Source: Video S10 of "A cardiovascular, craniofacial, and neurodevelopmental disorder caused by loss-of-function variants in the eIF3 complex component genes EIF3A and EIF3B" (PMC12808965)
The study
The authors describe people with variants in EIF3A or EIF3B, and use CRISPR-Cas9 to make zebrafish mutants in the orthologous genes eif3s10 and eif3ba, whose development they examine.

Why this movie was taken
It is one of three example heart recordings from different homozygous eif3ba mutant embryos at 3 days post-fertilization, to be compared with a wild-type sibling. The signal is presumably the heart reporter Tg(myl7:EGFP), shown in false colour (dark purple low, yellow high). Embryos were treated with PTU to prevent pigment. The single panel is output from the PyHeart4Fish software: a cyan box labels the ventricle and a red box the atrium, each with an area in µm²; the dashed inner boxes are not explained. Frames are 0.04 s apart (25 per second), with frame number and time printed above; the usable part runs to about 7.3 s. Scale bar 50 µm.

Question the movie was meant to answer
What do the two heart chambers look like in this embryo, and how does each move over time?

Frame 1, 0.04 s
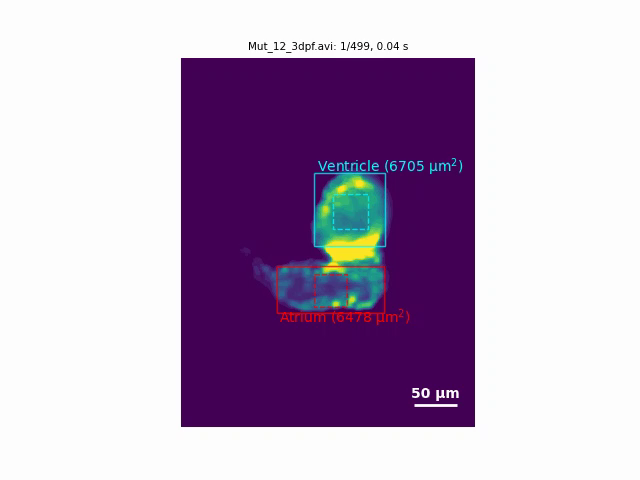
The embryonic zebrafish heart is a two-chambered pump: the atrium takes in venous blood and squeezes it through the atrioventricular canal into the ventricle, which ejects it into the outflow tract. Normally a pacemaker at the venous pole triggers each beat, and conduction slows at the canal, so the atrium contracts before the ventricle. The presumed myl7:EGFP reporter fills cardiomyocytes, so the frame shows heart muscle but not blood, endocardium or valve leaflets. Eif3ba belongs to the eIF3 complex, which helps load ribosomes onto mRNAs; the recording tests whether its loss alters heart form or beating.

In this mutant, both chambers have formed and express the reporter. The ventricle is compact and rounded with a strong rim, while the atrium is elongated, dimmer and probably thinner-walled, tapering toward what is likely its venous end. The very strong signal at the narrow junction probably reflects overlapping or folded muscle seen through depth. The chambers meet nearly end to wall, which could mean incomplete looping or simply viewing angle. The similar areas (6705 and 6478 µm²) roughly match the boxes, so they are not true chamber outlines. One frame cannot establish contraction phase, rhythm or a defect without the sibling.

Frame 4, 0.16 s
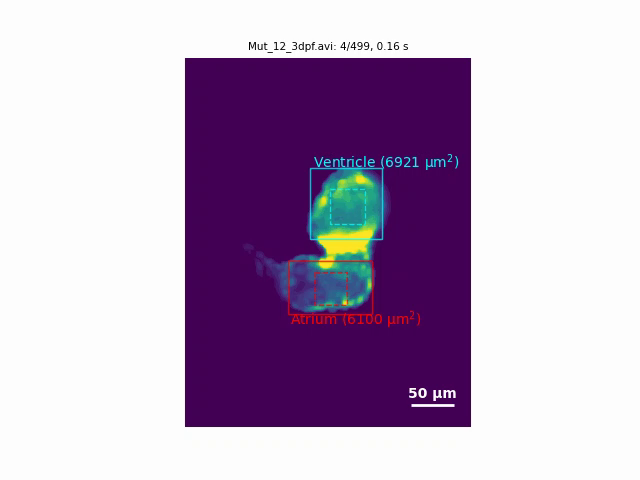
The atrium is most likely in systole. Over 0.12 s both ends draw in, cutting its length from roughly 125-130 to 105 µm, while the chamber rounds up toward the canal. Its projected outline falls by at least 10%, and the myocardium at its blunt end bunches into a sharper, brighter rim. This is what a thin-walled muscular sac should do as its sarcomeres shorten and it expels blood. Most of the change is complete by 0.12 s. The heart rolling could also contribute, and neither blood nor calcium is seen. The falling box area (6478 to 6100 µm²) does not by itself measure emptying, because the box now cuts off the venous end.

The ventricle enlarges slightly (box 6705 to 6921 µm²), opposite to the atrium, as if receiving atrial blood. Its larger movement is a shift of the whole chamber and the canal about 5-7 µm away from the atrium, perhaps because the rounding atrium pushes the canal. The ventricle shows no clear systole. The atrium's elongated form noted earlier was partly a moment in its motion, not a fixed shape.

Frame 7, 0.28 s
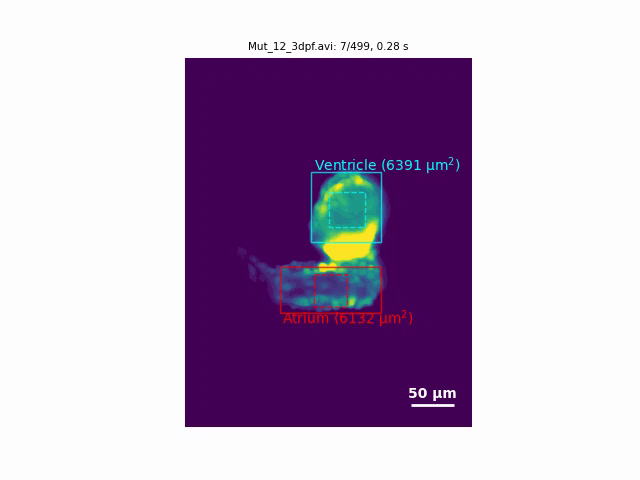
The atrium reverses its shortening and appears to relax and refill while the ventricle starts its own contraction, the order expected of an atrium-first beat. The atrium lengthens at both ends by roughly 15 µm, then keeps flattening, losing about 10 µm of depth as the canal moves some 6 µm toward it. Its projected outline grows by about 10% despite the flattening. Myocardium that was bunched into a bright rim at its blunt end spreads into a dimmer, blurrier edge, as if the wall is stretching. The compact shape was therefore probably the contracted one, although depth and blood flow are hidden.

The ventricle shrinks slightly as its box area falls steadily (6921 to 6391 µm²), and its dense canal-side muscle thickens, which fits a shallow systole following the atrium. Its interior does not brighten overall, and much of the motion is the whole chamber shifting toward the atrium. If the canal-side muscle is counted, the ventricular outline does not shrink, so effective pumping is not yet shown.

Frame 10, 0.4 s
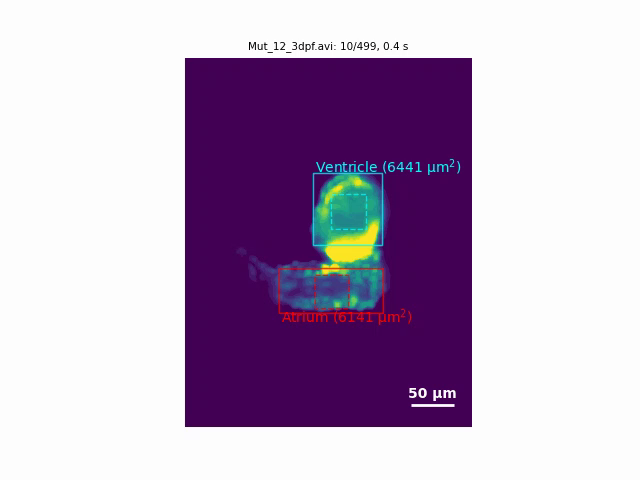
The heart has entered a quieter phase: the atrium stays long while the ventricle appears to hold its contracted state. The atrium's fast reshaping fades to a slow creep. The canal settles only about 2-3 µm further toward it, the opposite atrial wall hardly moves, and its outline changes little. This slowing, with the wall still dim and spread out, fits the pause between atrial beats, when the chamber would normally fill passively. It supports the smaller, compact shape near 0.16 s as the contracted one.

The ventricle keeps its rounded outline and strong rim but stays at its smallest: its box area is almost flat (6391 to 6441 µm²), it is a few micrometres narrower than at 0.16 s, and its canal-side muscle remains thick. This is probably a sustained ventricular systole rather than inactivity, but the excursion is shallow or partly hidden by the view. The atrial box value rises and falls back without a matching outline change. The next atrial shortening would give the beat interval.

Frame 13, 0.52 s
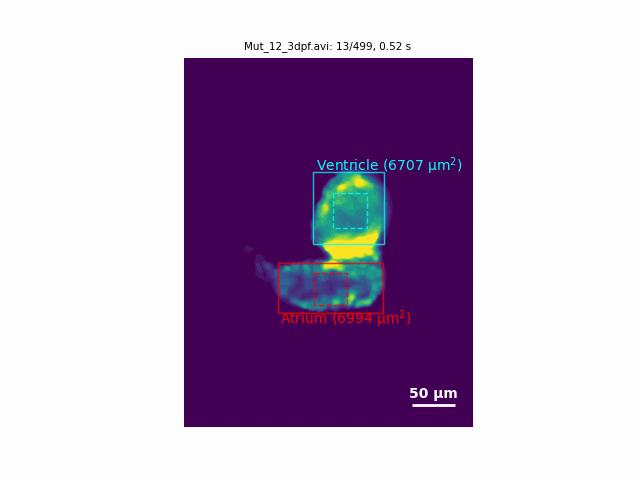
The ventricle relaxes and the atrium reaches its longest state, just before the next atrial squeeze. The ventricle enlarges mostly by 0.48 s (box 6441 to 6705 µm², then 6707), widening while its canal-side muscle thins and its rim breaks into patches. The canal hardly moves until then. This ventricular expansion therefore starts before any atrial shortening and probably reflects relaxation with some passive filling, although rotation could contribute.

The atrium keeps lengthening slightly to about 130 µm at 0.48 s, when it is probably near its fullest. At 0.52 s the two ends together have drawn back roughly 8 µm and the canal has begun to move away, by about 3-4 µm. The end wall has not yet brightened as it did near 0.16 s, so this is at most the first sign of contraction. The heart has nearly returned to its state at 0.04 s after 0.44-0.48 s, suggesting roughly 125-135 beats per minute, within the range usually seen at this age, but one interval cannot establish rhythm.

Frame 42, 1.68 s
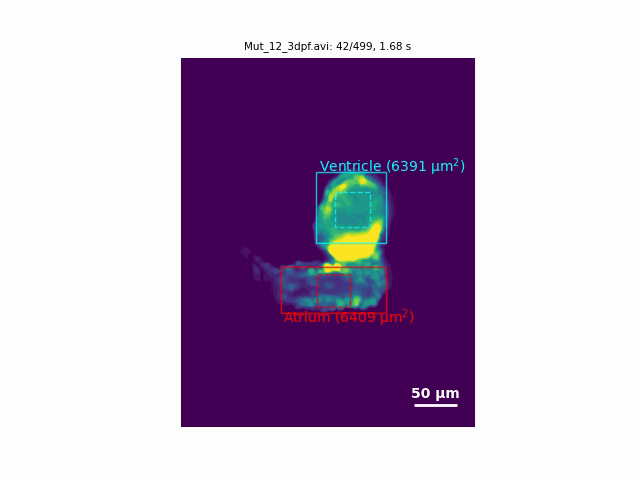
The heart keeps a repeating beat over this interval, with the atrium and ventricle moving in the same order as before and no sign of a change in chamber form or reporter level. The atrium lies long until about 1.40-1.44 s, shortens by roughly 20 µm while the canal moves about 9 µm away from it, is most compact at 1.52-1.56 s, and is long again by 1.64 s. Its shortening recurs about every 0.46 s, near 130 beats per minute. The projected atrial outline falls by about 12% or more with each squeeze, which supports emptying although depth is hidden.

The ventricle reaches its largest size as the atrium is most compact, then shrinks as the atrium re-lengthens (box 6868 to 6391 µm², about 7%). This one-to-one, atrium-first coupling suggests conduction across the canal works despite eif3ba loss. The ventricle's excursion is shallow, which could mean weak contraction or shortening mostly out of view; only the sibling comparison can decide.

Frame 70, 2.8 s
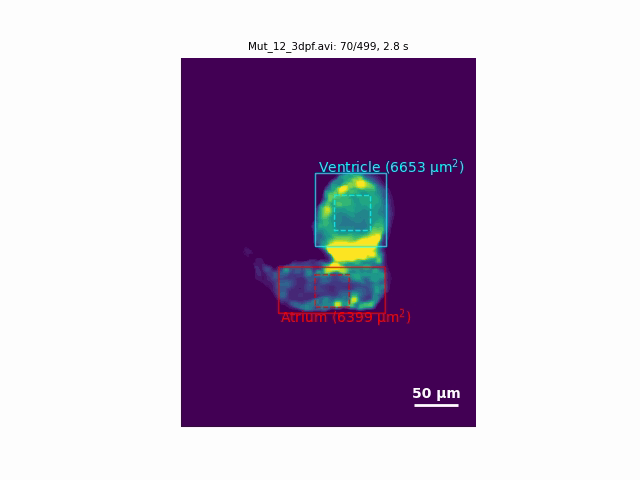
The mutant heart keeps the same beat, with chamber form and reporter level unchanged. The atrium shortens quickly from 2.36 s, its blunt end drawing in, is most compact at 2.44-2.48 s, is long again by about 2.56 s, then changes slowly. Compared with earlier shortenings, this gives about 0.46 s per beat, near 130 beats per minute, with no dropped beat seen.

The ventricle shrinks as the atrium re-lengthens (box 6921 at 2.48 s to 6441 µm²). Its dense canal-side muscle thickens at the same time, then thins by 2.8 s, probably as myocardium bunches and relaxes. The box partly excludes this region. With it included, the ventricular outline does not shrink, although the area inside the dense muscle falls by roughly 5%. The box may therefore overstate emptying, and rotation could contribute.

By 2.8 s the ventricle has begun enlarging (6653 µm²) while the atrium is still long, as it was before the previous atrial shortening. Ventricular relaxation, probably with some passive filling, thus starts before the atrial squeeze adds to it. In other zebrafish embryos, early filling by ventricular suction likewise precedes the atrial wave (PMC2773122); blood flow is unseen here.

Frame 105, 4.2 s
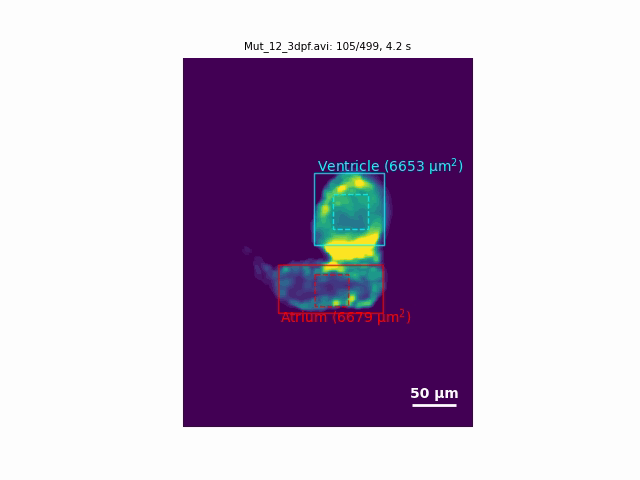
The mutant heart holds a steady rhythm, returning to almost the same state after 1.4 s. The atrium is long, the ventricle is re-enlarging and the canal-side muscle has thinned again. With about 0.46 s between beats, this spans three cycles, so the venous pacemaker probably keeps near 130 beats per minute. Neither chamber shows progressive dilation or loss of reporter.

In the latest beat, the atrium shortens by roughly 20 µm within about 0.12 s, is most compact at 3.84 s, and is long again by 3.96 s. The ventricle peaks with it, then shrinks (box 6921 to 6390 µm²) until 4.04 s and enlarges more slowly. As it shrinks, the canal moves toward the re-lengthening atrium. In a shared pericardial space, this motion may help redistribute volume and aid atrial filling, though flow is unseen.

So the contractile machinery still works in this mutant, perhaps supported by maternal eIF3 or the paralog eif3bb; normal pump strength remains unproven.

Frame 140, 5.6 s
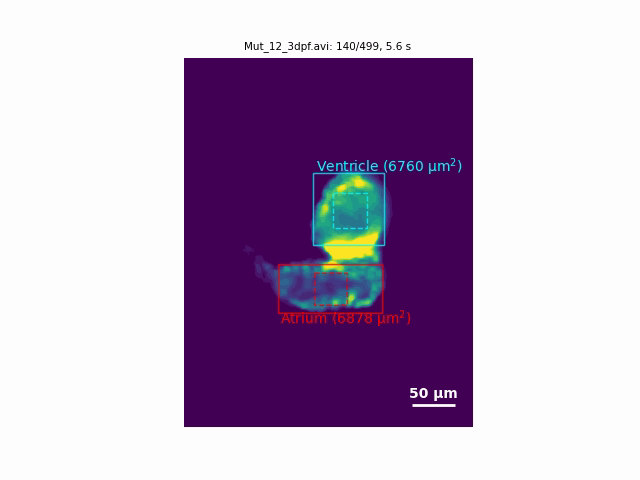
The mutant heart keeps the same beat, and neither chamber dilates or loses reporter. The atrium is most compact at 5.24 s, 1.4 s after its compact state at 3.84 s, so three cycles again give about 0.47 s per beat, near 130 beats per minute. This steadiness argues against intermittent pacemaker failure or conduction block over this period.

The latest beat shows that the ventricle contracts for longer than the atrium. The atrium shortens and is long again within about 0.2 s. The ventricle shrinks as the atrium re-lengthens, reaching its smallest near 5.36 s (box 6921 to 6391 µm²), then stays small, with dense canal-side muscle, until about 5.48 s. By 5.6 s that muscle has thinned and the ventricle is enlarging. The hold probably reflects a sustained ventricular action potential, though voltage and calcium are unseen.

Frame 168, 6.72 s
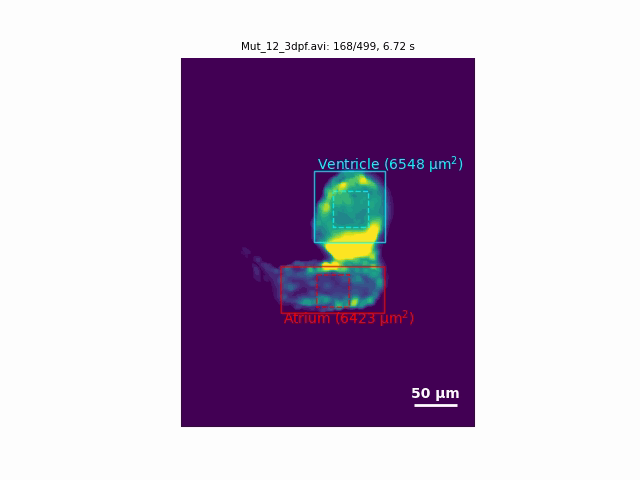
The mutant heart keeps its steady, atrium-first beat. At 6.52 s it nearly repeats its 5.6 s state, so two cycles took 0.92 s, or 0.46 s each (about 130 beats per minute). Neither chamber dilates or loses reporter. The two labelled times differ only in phase: the ventricle was filling at 5.6 s, whereas by 6.72 s it has begun to contract, with its box down from 6760 to 6548 µm² and its canal-side muscle thickened.

This beat shows how the chambers move against each other. While the ventricle stays small, from about 6.28 to 6.44 s, the canal sits toward the atrium and the atrium is at its flattest. The ventricle then starts to expand while the canal hardly moves. Between 6.48 and 6.56 s the canal and the whole ventricle shift about 8 µm away from the atrium. The atrium begins to shorten and its outline begins to fall over the same interval, so this withdrawal may be the contracting atrium rounding up and pushing the canal rather than ventricular recoil. After the atrium is most compact, at 6.60-6.64 s, its outline regains about 10% as the ventricle contracts and the canal returns. That timing would allow ventricular systole to help the atrium refill, though depth and blood flow are unseen.

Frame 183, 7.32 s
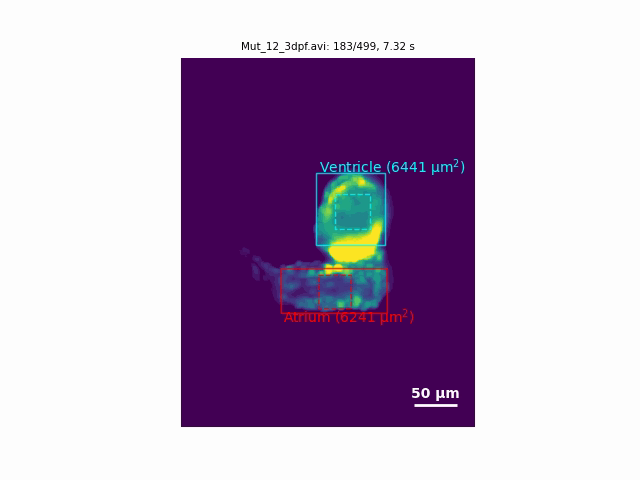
The mutant heart completes another atrium-first beat and ends in ventricular systole, with the ventricle small and its canal-side muscle thick, much as at 6.84 s. That recurrence, about 0.46-0.48 s later, keeps the rate near 125-130 beats per minute.

This beat separates ventricular relaxation from the atrial squeeze. Between 6.84 and 6.96 s the ventricle expands (box 6390 to 6705 µm²) and its canal-side muscle thins while the canal hardly moves; the atrium creeps to its longest, near 130 µm. Between 6.96 and 7.04 s the whole ventricle and canal shift about 8 µm away from the atrium as the atrium deepens and starts to shorten. By 7.08 s it has drawn in at both ends as the ventricle peaks (6868 µm²); by 7.24 s it is long and flat again, and the ventricle has shrunk to 6443 µm². The atrial outline falls by more than 10% during the squeeze, which supports emptying.

The atrium is probably fullest just before shortening, although depth and blood flow are unseen. Rhythm and coupling look intact in this eif3ba mutant; whether the shallow ventricular excursion is abnormal still requires the sibling.

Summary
The eif3ba mutant heart beats as a regular two-chamber heart. The atrium contracts first and the ventricle follows one-to-one, presumably through delayed conduction at the atrioventricular canal. The atrium shortens 16 times in 7.3 s, once every 0.46 s (130 beats per minute), with no dropped beat.

The atrium shortens and is long again within about 0.2 s (compact at 3.84 s and 5.24 s), and its outline falls by about 12%, which supports emptying. The ventricle is largest near that compact state. It then shrinks slightly as its canal-side muscle thickens (0.28, 1.68 and 7.32 s) and holds small for about 0.1-0.15 s. It relaxes while the canal stays nearly still (6.84-6.96 s). The whole ventricle and canal then shift about 8 µm away from the atrium as the next atrial squeeze begins (6.96-7.04 s). Chamber form and presumed myl7:EGFP signal at matching phases stay unchanged. Blood flow, calcium and voltage are unseen.

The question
The movie shows a compact, rounded ventricle with a strong rim and a long, dimmer atrium tapering toward its likely venous end (0.04 s). They meet nearly end to wall, which could reflect incomplete looping or viewing angle. The atrium moves clearly, shortening by about 20 µm (1.40-1.56 s, 3.72-3.84 s). The ventricle moves shallowly: its box varies by about 8% (6921 to 6390 µm², 3.84-4.04 s), its width by about 5%, and its outline does not shrink if the canal-side muscle is counted.

The study's wild-type recording that appears to match this set beats at almost the same rate (about 131 per minute). Its ventricular box is more than twice as large when full and falls by about 40% each beat (about 14,800 to 8,700 µm²), while its interior brightens strongly as the muscle thickens. Here the interior barely changes. Against that embryo, this mutant's ventricle is small and weakly contracting, while rate and coupling look normal. The boxes miss parts of both chambers and cannot give ejection, and one pair of embryos cannot give the usual size of the defect.

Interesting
1. The ventricle shifts more than it squeezes. Its far rim and canal side move together by about 6-8 µm, while its width changes by only about 5 µm; the clearest deformation is the thickening canal-side muscle. Contraction may be weak or regionally uneven, or the thickening may be rotation and overlapping muscle. I am confident of the pattern, not its cause. Light-sheet imaging with single-cardiomyocyte strain tracking, in mutants and siblings, would separate these.

2. The canal shuttles between the chambers: the atrium is flattest during ventricular systole (6.28-6.44 s), and the canal withdraws as the atrium starts to shorten (6.48-6.56 s), after the ventricle has begun relaxing. The atrium may therefore push the canal away, and the returning ventricle may help it refill. The timing is fairly secure; the causes are guesses. Tracking red blood cells (gata1:dsRed) in 3D, and arresting only the ventricle (for example in the half-hearted mutant, myh7), would test them.

3. Rate and strength come apart. The study describes mutant heartbeats as slow, weak and irregular, and another mutant recording from it beats at only about 83 per minute, but this embryo is weak without being slow or irregular. Maternal product or the paralog eif3bb may spare its pacemaker, or rhythm may need less new translation than chamber growth and contraction by this stage. The regularity is clear; the explanation is speculative. Maternal-zygotic mutants, eif3bb knockdown, puromycin-incorporation assays and later recordings would distinguish these.

